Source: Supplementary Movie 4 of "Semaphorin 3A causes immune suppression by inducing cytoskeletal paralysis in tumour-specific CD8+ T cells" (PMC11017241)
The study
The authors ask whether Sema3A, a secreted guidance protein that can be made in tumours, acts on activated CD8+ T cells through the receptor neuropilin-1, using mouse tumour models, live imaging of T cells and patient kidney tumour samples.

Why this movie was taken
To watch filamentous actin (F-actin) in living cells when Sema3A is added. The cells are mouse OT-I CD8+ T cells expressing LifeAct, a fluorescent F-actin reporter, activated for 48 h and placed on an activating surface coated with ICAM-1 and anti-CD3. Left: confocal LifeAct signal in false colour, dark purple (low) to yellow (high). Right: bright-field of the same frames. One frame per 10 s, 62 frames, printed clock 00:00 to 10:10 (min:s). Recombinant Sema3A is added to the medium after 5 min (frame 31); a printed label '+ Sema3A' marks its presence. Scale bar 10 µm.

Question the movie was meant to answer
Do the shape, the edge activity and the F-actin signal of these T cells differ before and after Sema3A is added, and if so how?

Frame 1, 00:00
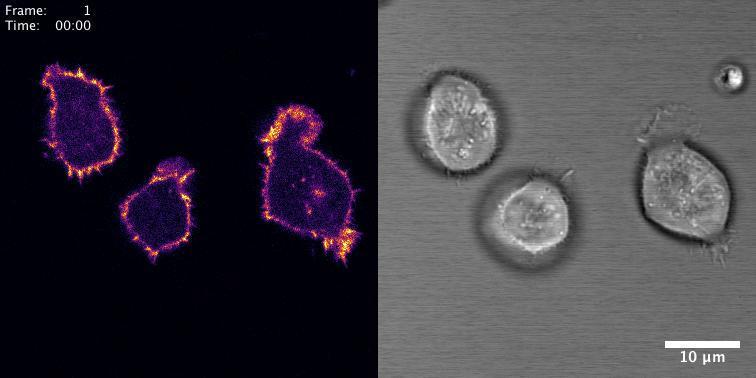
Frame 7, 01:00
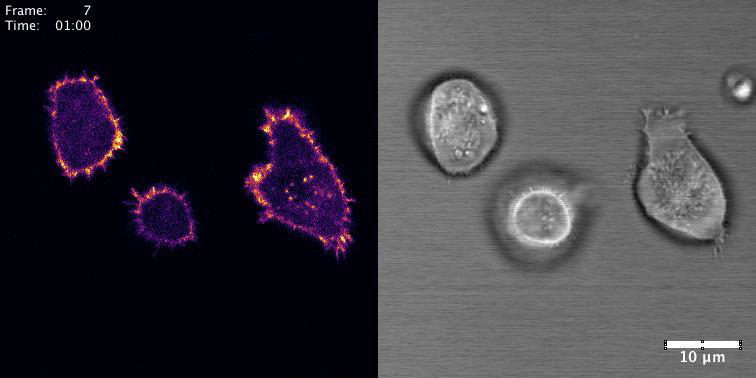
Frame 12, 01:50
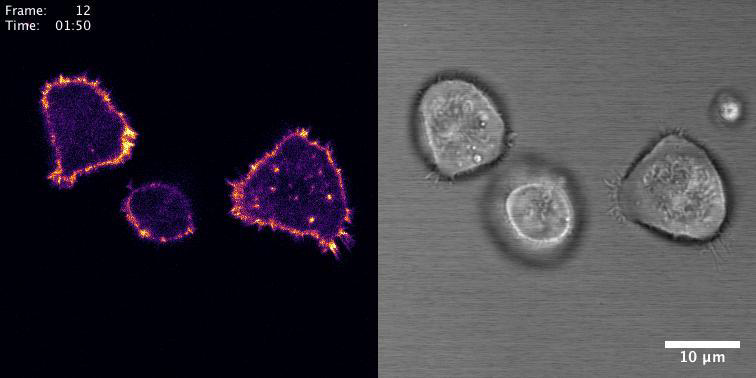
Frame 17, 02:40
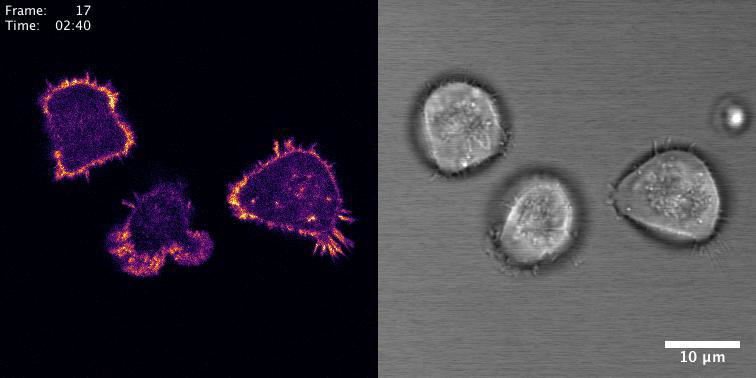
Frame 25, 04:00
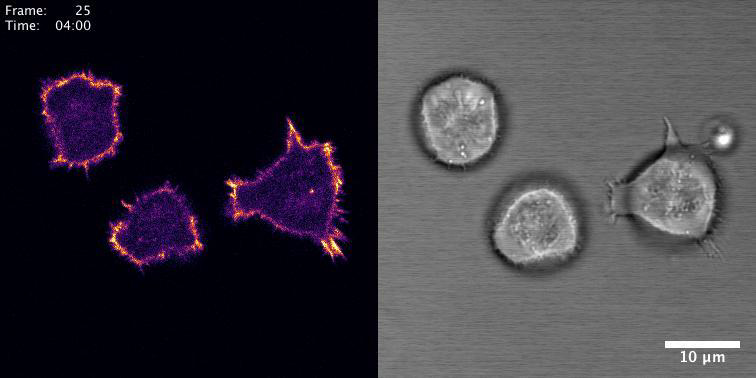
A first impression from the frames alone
Possible actin wave travelling around the cell before it opens a sheet. Seen: rim enrichment is successively strongest at the upper-left pole (about 01:00-01:20), the left flank (01:40), the lower left (01:50-02:10), then the bottom sheet with an adjoining lobe on its right (02:30-02:40). The notes describe a shift along the rim but not this ordered direction. Known: lateral waves of actin assembly occur in other spreading and migrating cells. Inference: an excitable Rac-Arp2/3 wave may steer where this T cell protrudes, and Sema3A might extinguish such waves. Changing tilt or focus could mimic part of it.

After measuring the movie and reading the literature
Actin band sweeps around one T cell
In one of three T cells filmed before the drug was added, a band of actin and outward pushing swept nearly half-way around the cell edge once, in about two minutes, most likely an example of the sideways-travelling edge waves already known in other cells.

One event, in one of three cells, in one movie; neither of two other usable movies repeats it. No Rac reporter, z-stack or faster frames exist here, so mechanism is untested.

In the five minutes before Sema3A, the middle T cell first rounds up, then re-spreads. The reader saw its actin-rich edge shift from upper left, down the left side, to a bottom sheet. That is in the pixels. An unwrapped rim map shows a diagonal band. Mean rim-actin direction turns from 98 to 259 degrees over frames 6-17. The trend survives 18 changes of centre, band width and measure, at 16-23 degrees per 10 s, roughly 8-12 um/min along the edge. Direction-symmetrised surrogates never matched it (0 of 300); the two neighbours show nothing.

One front or a relay of flashes? Predicting left-out frames, a moving band scores 0.59, against 0.13 for a static patch, 0.47 for two switching patches, 0.48 for a cross-fade and 0.49 for three patches. Against this, the band dwells at upper left, crosses the left flank within one or two frames and dwells at lower left, and one in-sample fit slightly prefers the cross-fade (0.640 to 0.617). A relay is disfavoured but possible at 10 s sampling. The final right-hand lobe grows from an older bright spot and is probably separate.

Rotation is unlikely: spikes and a lower-right spot stay put while the band passes, though bright-field texture correlates poorly. Tilt could contribute early, since the footprint falls from 5766 to 3530 px, but cannot create the later sheet.

Protrusion turns with the band, from about 130 to 317 degrees, but actin does not lead it: correlation is best with the edge 10 s earlier or simultaneous. So 'the wave steers the sheet' is not supported. The event ended over two minutes before Sema3A, so suppression cannot be judged.

The paper reports an undulating lamellopodium and shows this field as time-coloured contours; its kymograph is a straight line through another cell, and Supplementary Fig. 5f is a still. Lateral edge waves are established: PMC3305346, the nearest paper opened, describes them in Dictyostelium and cites them in many spreading cells. Recent T-cell actin waves run outward, not around the rim.

Verdict: a real, ordered, single event, probably a known kind of lateral edge wave. Perimeter kymographs at 1 s from many cells, with z-stacks and mutant Sema3A, would decide.

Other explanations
1. Stepwise hand-over between neighbouring protrusion sites (about 20%). For: dwell, jump, dwell; cross-fade as good in one in-sample fit. Against: frame 11 spans the gap; two-patch, cross-fade and three-patch relays all predict left-out frames worse, 0.47-0.49 against 0.59. Neighbouring frames are correlated, so this favours but does not prove travel; needs 1 s frames.

2. Tilt or wobble of a rounded cell through the confocal plane (about 12%, mainly frames 6-12). For: footprint falls from 5766 px (frame 1) to 3530 (frame 7) and is 7055 at frame 17; bright-field shows a rounded, defocused cell with a hazy upper-right flap. Against: the rim stays a closed thin outline and filopodia stay sharp; tilt alone does not make the sheet of frames 14-17. No z-stack, so untested directly.

3. Rotation of the cell carrying a fixed patch (about 2%). Against: the lower-right spot and upper-left spikes stay near 315 and 135 deg as the band passes; bright-field texture gives no consistent turn (+6 to -13 deg per frame, mixed sign). Texture correlation is low (0.09-0.49), while a simulated 14 deg turn was recovered in every frame.

4. Chance or segmentation (about 1%): surrogates 0 of 300, so still below about 0.01 after choosing one of three cells.

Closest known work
Nearest opened: PMC3305346 (passages read): in Dictyostelium, protrusive activity travels along the cell boundary; curvature waves about 11 um/min relative to adherent migrating cells, about 35 when non-adherent. Same kind of motion and similar lower speed; different cell and no actin label. It says Doebereiner et al. found wave-like protrusion common to a wide range of slow-moving cells, especially during spreading.

Doebereiner et al. 2006, Phys Rev Lett, 'Lateral membrane waves constitute a universal dynamic pattern of motile cells': not opened; title seen in the reference list of PMC3080874 (keyword passages read). I recall that it includes T cells on coated surfaces; this is a lead, not checked.

PMC12936205 (passages read): actin waves in primary T-cell synapses, outward across the interface, not around the rim.

PMC5762918 (abstract only): cortical travelling waves in immune cells, much faster than typical actin waves. PMC7850500 (abstract only): excitable actin wave model.

Left as new: one LifeAct example in one activated CD8 T cell.

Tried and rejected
First IRM segmentation gave frame-wide radius jumps in Movie 5 and was replaced by 5 s averaging; one run failed. In the rerun two small direction indices were nominally significant (0.087 Movie 5 ruffle, p 0.01; -0.084 Movie 6 edge speed, 0 of 100) but far below 0.451 and without a significant moving-band gain (p 0.41, 0.42), so not counted as repeats. Body-centred edge speed was dominated by centre shifts; the fixed-centre map was used. The right cell's protrusion shifts from top to left, but the test finds no net travel. The brighter rim and frozen outlines after Sema3A cannot speak to this event.

